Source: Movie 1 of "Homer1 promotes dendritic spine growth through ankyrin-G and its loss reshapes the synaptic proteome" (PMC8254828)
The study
The authors ask whether the 190 kDa form of ankyrin-G works with Homer1 in dendritic spines of cultured mouse cortical neurons. Ankyrin-G 190 contains a PPXXF motif, the type of sequence recognised by Homer's EVH1 domain; F1609R is a single amino acid change in that motif.

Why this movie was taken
It belongs to the live confocal imaging of spines with mature shapes (heads above 0.6 µm²). Neurons carried tdTomato, a red cell fill showing spine shape, together with GFP-tagged ankyrin-G 190, either wild type (left, "WT") or F1609R (right). Only red is shown, apparently as a 3D surface rendering, so surface detail partly depends on the rendering. Each panel shows one spine above its dendrite. Stacks were taken every minute for 10 min; the movie has many more frames, so in-between frames may be interpolated. The printed clock runs from 0.500 to 9.968, presumably minutes (no unit is printed). Scale bar 0.3 µm.

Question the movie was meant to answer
How does the shape of the spine head change over about 10 min with each form of ankyrin-G, and do the two differ?

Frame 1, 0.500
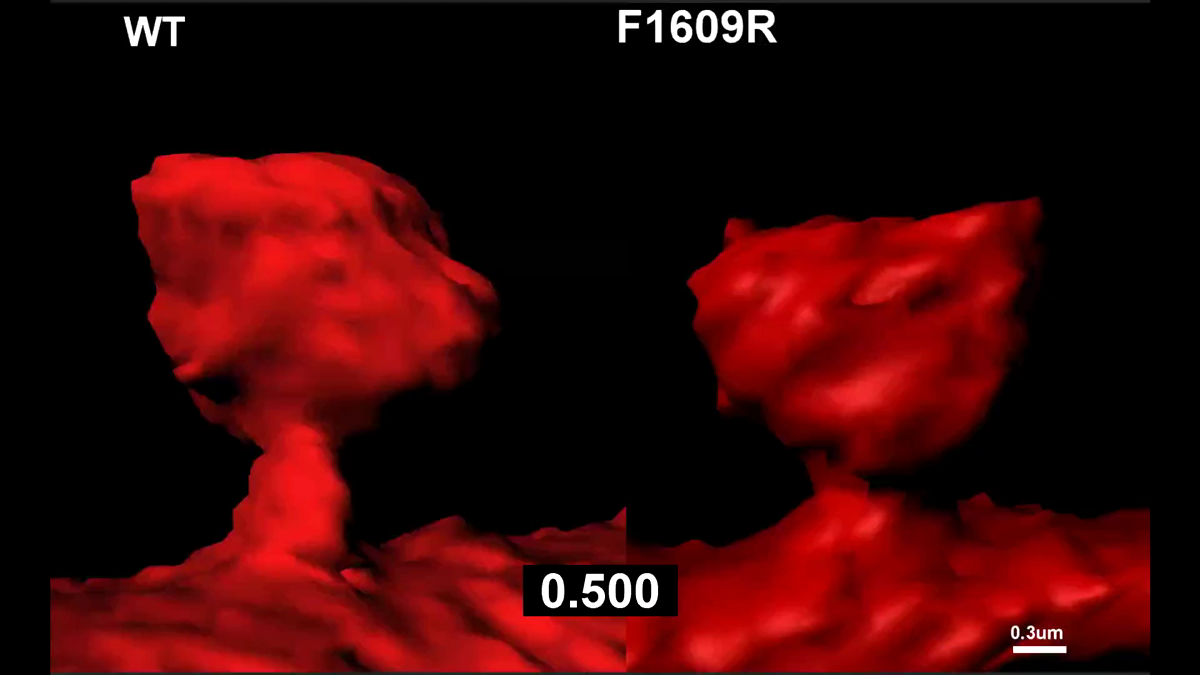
Each neuron holds a mature, mushroom-type spine, the postsynaptic half of what is usually an excitatory synapse: a bulky head joined to the dendrite by a narrower neck. In such spines, a branched actin network fills the head and turns over within minutes, so its edge can shift even while the synapse persists. Beneath the membrane, Homer1 links glutamate receptors and other scaffolds in the postsynaptic density, and ankyrin-G 190 couples membrane proteins to the spectrin-actin skeleton. If Homer's EVH1 domain grips ankyrin-G's PPXXF motif, F1609R should weaken that link, and the experiment asks whether the head's shape then behaves differently. Endogenous ankyrin-G is probably still present, so the mutant may compete with it rather than replace it.

At the start, both neurons support heads roughly 2 µm across, assuming the scale bar serves both panels. The wild-type spine has a broad, lobed head on a stout neck; the F1609R spine has a similarly wide head, flared into corners at its top, on a short, thin neck. tdTomato reports cytoplasmic shape only, so actin, Homer1 and the synapse itself are unseen, and fine corners may come from the rendering. These starting differences between single spines cannot be assigned to the mutation; the test is how each head changes from here.

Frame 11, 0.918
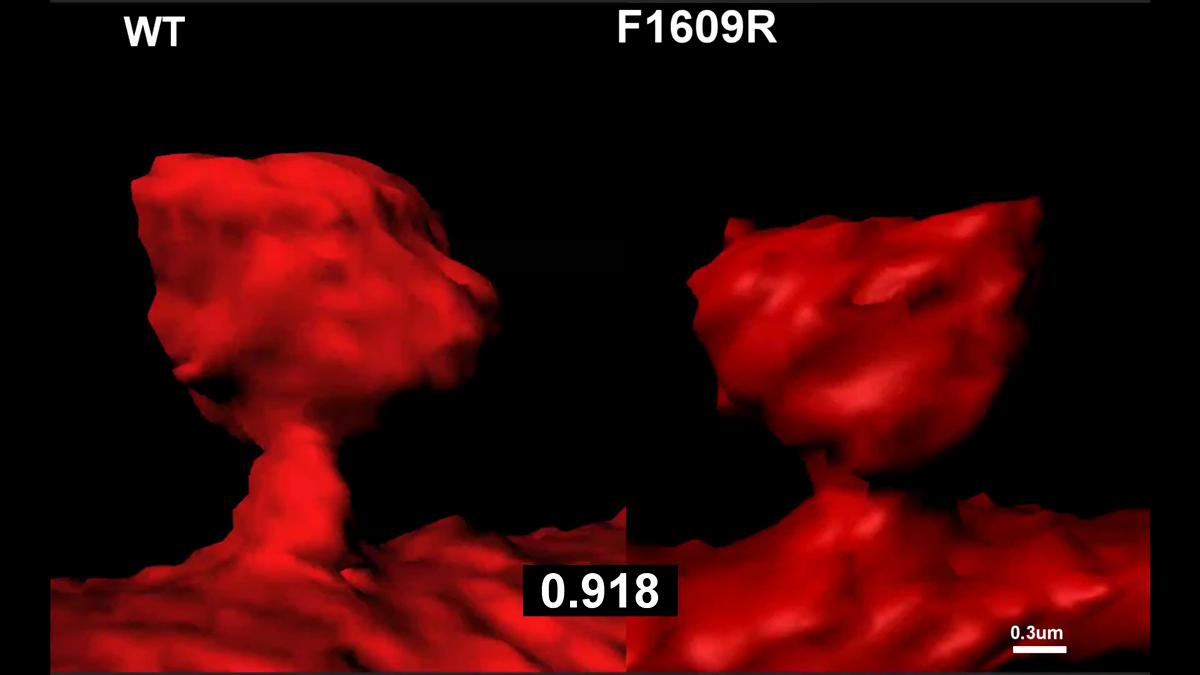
Neither spine visibly changes its shape over this interval: both the wild-type and F1609R heads keep the same outlines, lobes and corners, and both necks keep their width. If the clock is in minutes, this is only about 25 s, and with one stack per minute both frames probably show the same recorded time point. The stillness therefore cannot be read as a stable cytoskeleton, nor as evidence that the two forms of ankyrin-G act alike. Actin in spine heads is known from other work to keep turning over on this timescale, and a head can hold its shape while filaments grow at the membrane and disassemble deeper inside, but a cytoplasmic fill would not reveal that exchange. The comparison has to wait for the next sampled shapes.

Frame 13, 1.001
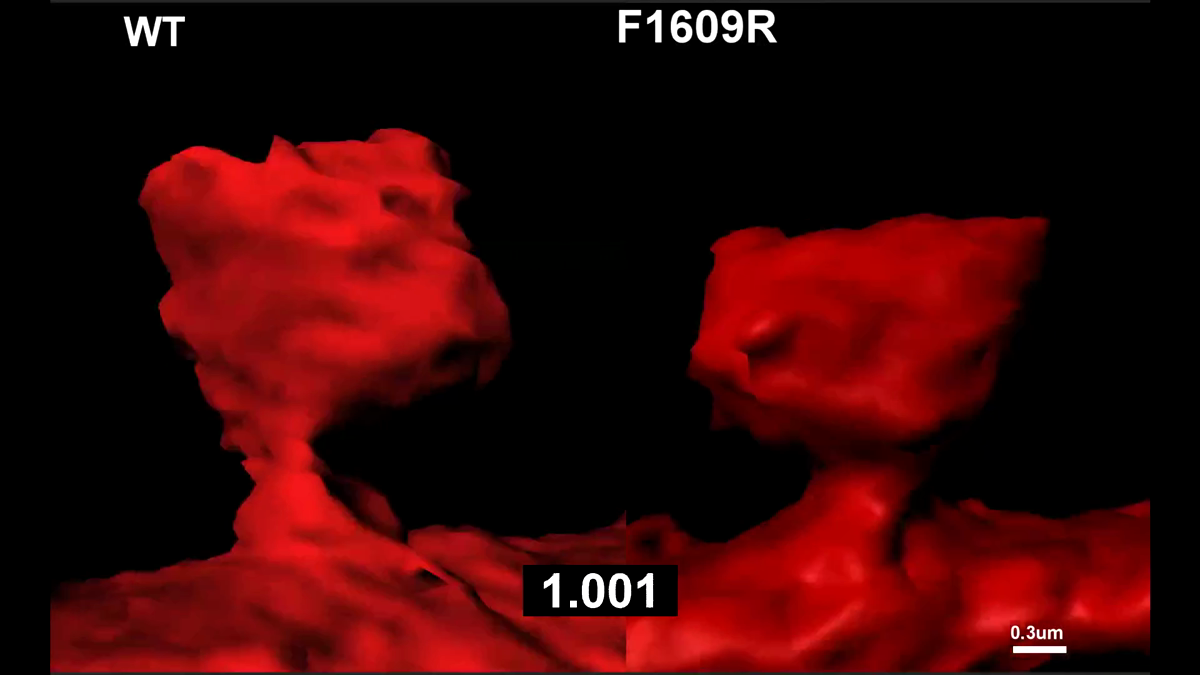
Both spines change shape between what are probably two successive one-minute stacks. The outlines dissolve into each other, so the sudden switch does not mean the heads remodelled within seconds, and it supports the earlier view that the preceding stillness was one held time point.

The wild-type head pushes its far end outward by roughly 0.1–0.3 µm, most on one shoulder, splitting a smooth crown into lobes with a notch between them. Its underside becomes a longer taper, although the neck stays about 0.4 µm wide at its narrowest. The F1609R head keeps its width and broad flat top, but its base becomes shallower and its neck thickens from about 0.3 to 0.5 µm. Local actin polymerisation pushing the membrane, with disassembly or contraction elsewhere, probably drives such reshaping, as known in other spines.

Neck widths lie near the resolution limit, so surface thresholding or slight tilting could contribute. The wild-type outline shifts somewhat more, but one step cannot yet separate the two forms of ankyrin-G.

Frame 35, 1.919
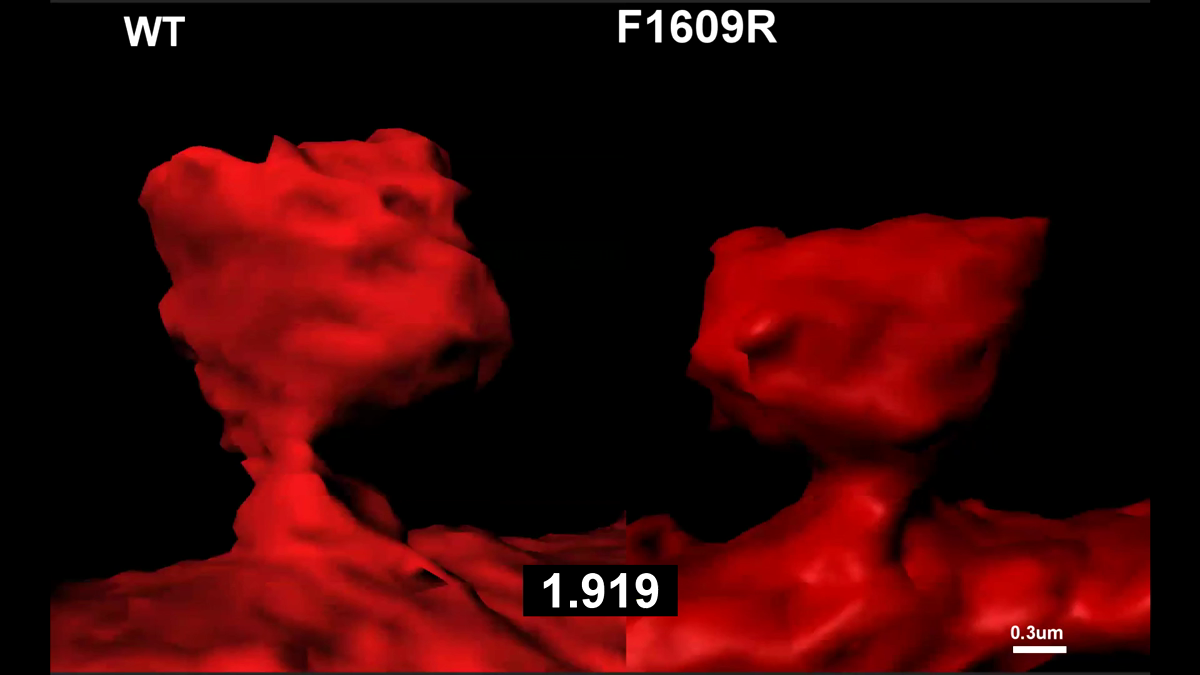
Neither spine shows any new remodelling here: the wild-type head keeps its lobed crown and narrow neck, and the F1609R head keeps its flat top, side corner and thickened neck, down to the smallest surface bumps. A living spine membrane would be expected to fluctuate at least slightly over nearly a minute, so this exact stillness almost certainly means that one stack is being held on display. The hold spans almost a full clock unit after the switch near 1.0, which fits stacks taken every minute and strengthens the reading of the clock as minutes.

Whatever actin-driven movement either head makes between stacks therefore goes unrecorded; an edge that advanced and retracted within the minute would leave no trace. The evidence for both forms of ankyrin-G still consists of one shape change per spine, too little to say whether the F1609R head is more or less stable than the wild type.

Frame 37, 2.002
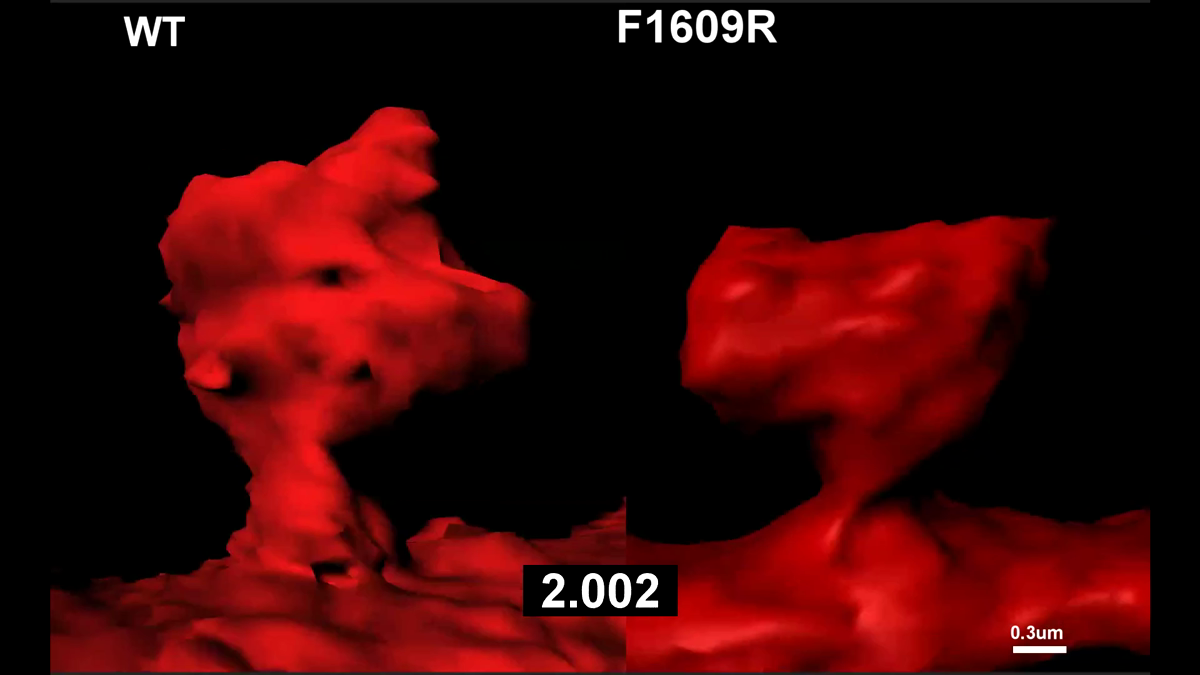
The wild-type spine remodels its head strongly between what are probably the second and third one-minute stacks, gaining membrane in some places and losing it in others. One far shoulder draws back by about 0.15 µm while the opposite side rises into a peak and a lateral lobe extends by about 0.1 µm, leaving a deep notch between them. Such opposed movements suggest separate actin patches, some polymerising against the membrane while others disassemble or contract, rather than uniform swelling.

The F1609R head keeps its broad, flat top and far corner and changes mainly below: its side bump smooths out and its underside tapers into a thinner neck. The wild-type neck thickens from about 0.4 to 0.5 µm, while the mutant neck gives back most of its recent thickening, so these look like fluctuations or thresholding effects rather than trends.

In this step the wild-type head outline moves more, but the dendrite surfaces also shift, so rendering contributes, and one pair of spines cannot establish an effect of Homer1 binding.

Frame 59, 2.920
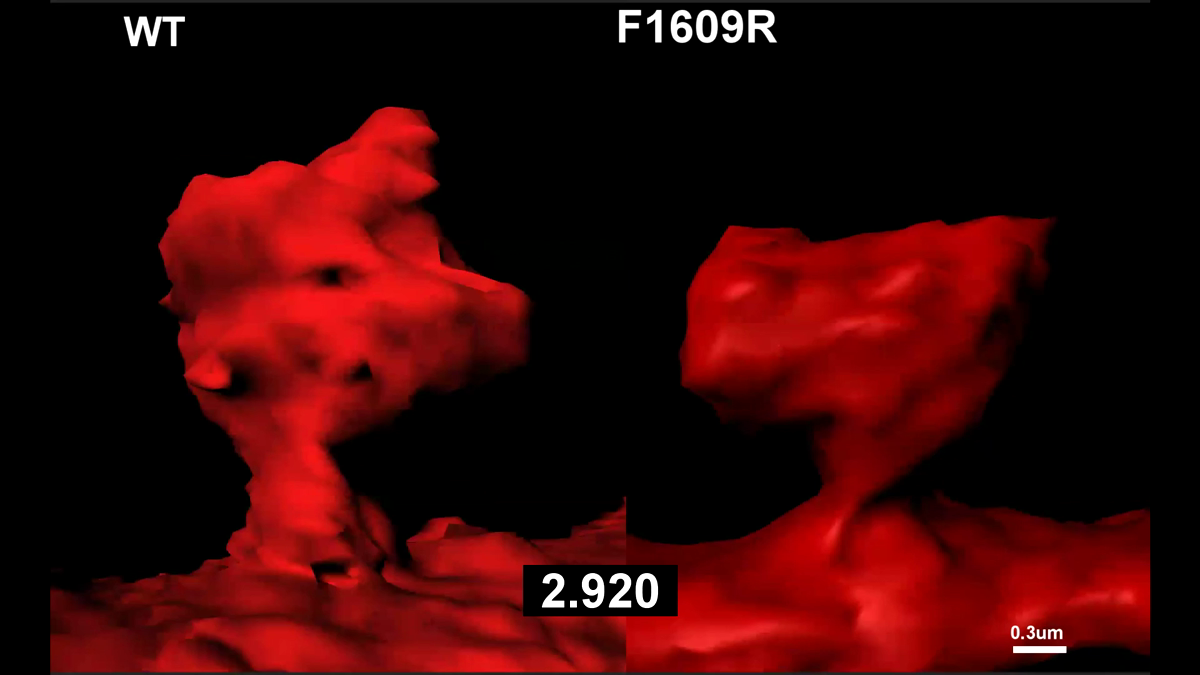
Neither spine visibly remodels over this interval: the wild-type head keeps its peak, notch and lateral lobe, and the F1609R head keeps its flat top and thin neck. This is almost certainly the third stack being held on display until the next one near clock 3.0, as in the previous minute.

The wild-type peak and lobe therefore cannot be called stable protrusions. Whether actin beneath them is still polymerising, or already disassembling, will show only in the next stack: persistence would suggest lasting growth, and retraction would suggest a passing fluctuation. The evidence remains two shape changes per spine, with the wild-type outline moving more in the second, and this hold adds nothing for or against an effect of weakened Homer1 binding.

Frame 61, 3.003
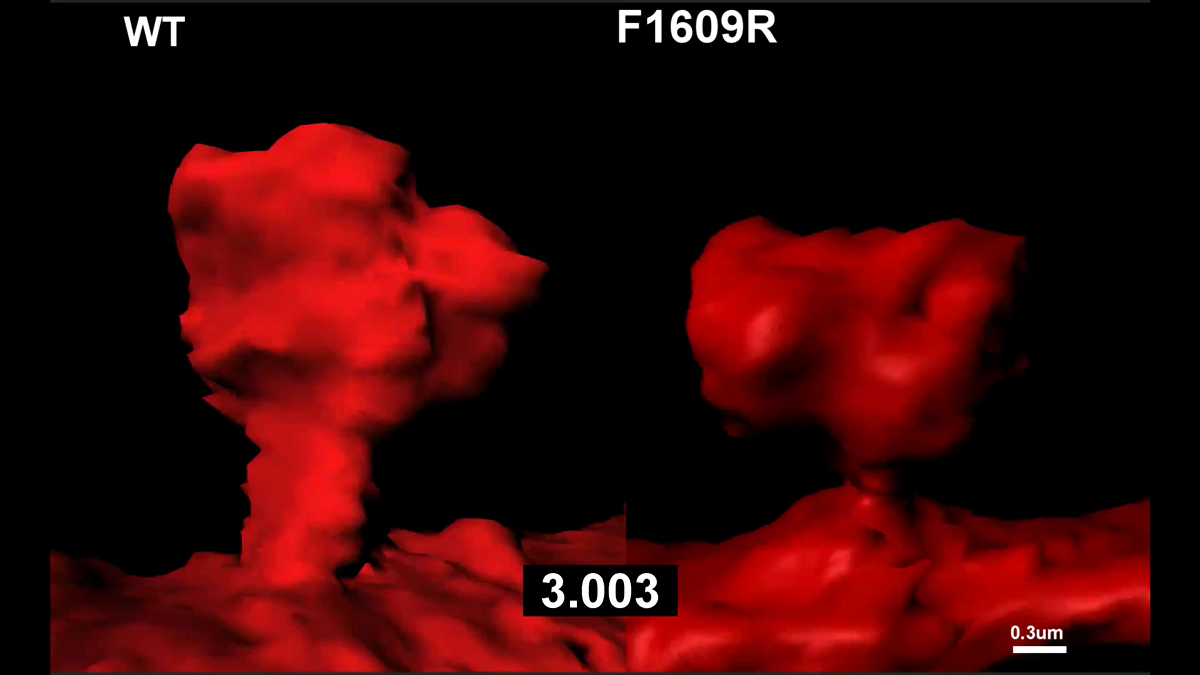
The wild-type spine keeps one of its two recent protrusions and loses the other, which answers the question left by the last hold. The tall peak withdraws, by up to about 0.4 µm along its outer side, while the middle of the crown and the opposite shoulder advance roughly 0.2 µm; the lateral lobe persists, fuller and set off by a cleft. The peak therefore looks like a passing protrusion, probably from a short-lived actin patch, whereas actin under the lobe may have lasted at least one more minute.

The F1609R head also remodels: its far top corner pulls back by about 0.15 µm, its edges round off, and its underside fills out above a pinched neck, making the head more compact while its top stays broad and flat.

The wild-type neck thickens again and the mutant one stays thin, but rendering threshold could explain both. The wild-type outline again moves more, still in just one spine per form.

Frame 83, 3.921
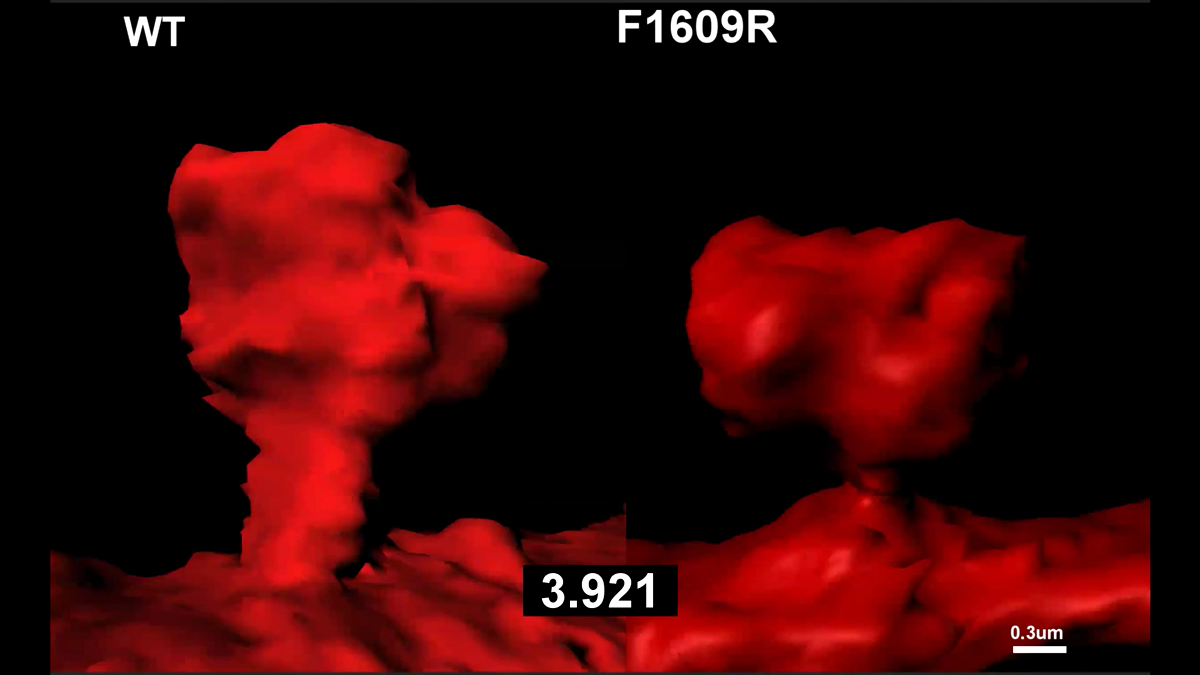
Neither spine visibly remodels during this interval: the wild-type head keeps its domed crown and clefted lateral lobe, and the F1609R head keeps its rounded, compact form above a pinched neck. As in earlier minutes, this is almost certainly one stack, the fourth, held until the next is due near clock 4.0, so it says nothing about how steady the actin beneath either membrane is.

The record therefore stands at three shape changes per spine, with the wild-type outline moving more in the last two. Two questions carry forward: whether the wild-type lateral lobe lasts into another stack, which would suggest sustained actin support there, and whether the F1609R head stays compact or spreads again, which would mark its rounding as another passing fluctuation.

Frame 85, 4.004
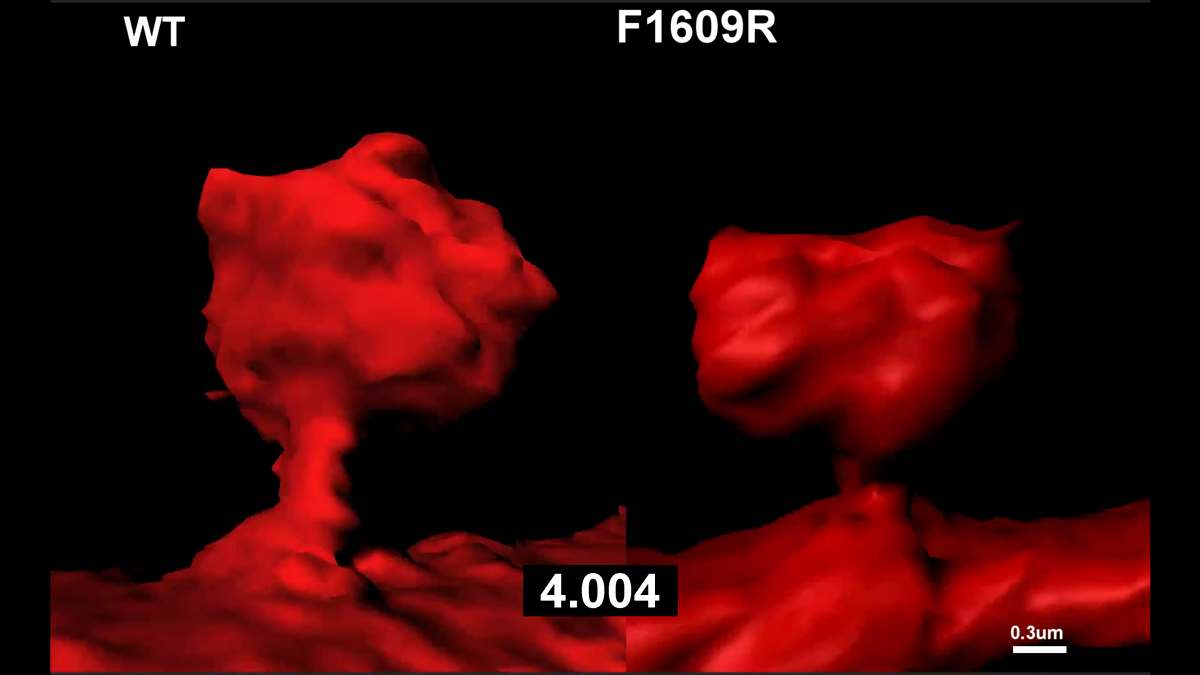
The wild-type head shifts sideways toward its lateral lobe by about 0.14 µm, mostly as one piece. Its outer side and shoulder draw in by about 0.15 µm while the opposite flank moves out by up to 0.1 µm, and sliding the head back removes a large part of the difference. A lean of the spine or movement of the sample could do this, so little of the step needs actin remodelling. The lateral lobe lasts into a third successive stack, so actin support there has probably lasted about two minutes, although the cleft beside it grows shallower. The domed crown gives way to a small knob nearer the lobe, a change of shape that a shift alone does not explain.

The F1609R head stays compact, so its rounding outlasts one stack. Its width barely changes, its underside smooths, and its top corner sharpens only slightly.

The wild-type neck thins from about 0.6 to 0.4 µm, reversing two steps of thickening, while the mutant neck stays pinched. Part of the wild-type dendrite surface also drops by about 0.1 µm, so a threshold or positional change may contribute to the thinning. The wild-type outline moves more for a third step, but this time mainly by displacement.

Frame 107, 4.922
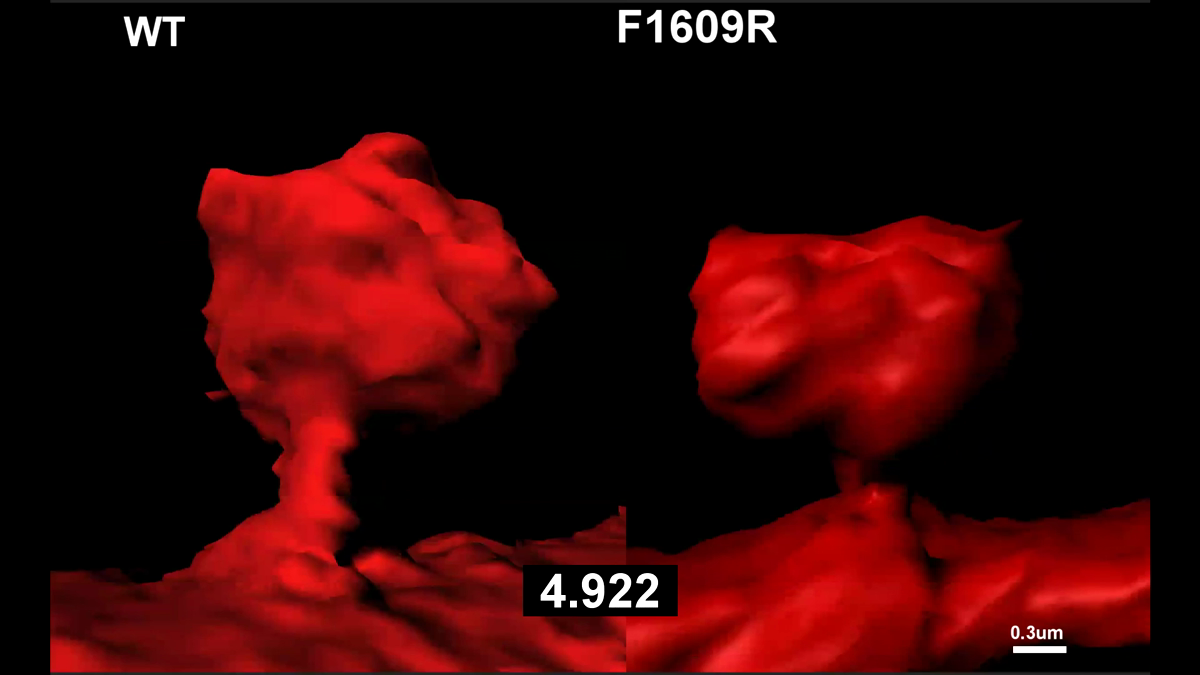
Neither spine visibly remodels over this interval: the wild-type head keeps its small knob, its merging lateral lobe and its thinned neck, and the F1609R head keeps its compact form and pinched neck. This is almost certainly the fifth stack held until the next one near clock 5.0, so it adds no evidence about how steady the actin is under either membrane.

The record stands at four shape changes per spine, with the wild-type outline moving more in the last three, although in the latest mainly by shifting sideways. The next stack can test what that shift was. If the whole head slides back, leaning of the spine or sample movement becomes the likelier cause; if single lobes rise or sink, local actin remodelling does. It will also show whether the F1609R head stays compact for a third stack, though that would still describe one spine, not the effect of losing Homer1 binding.

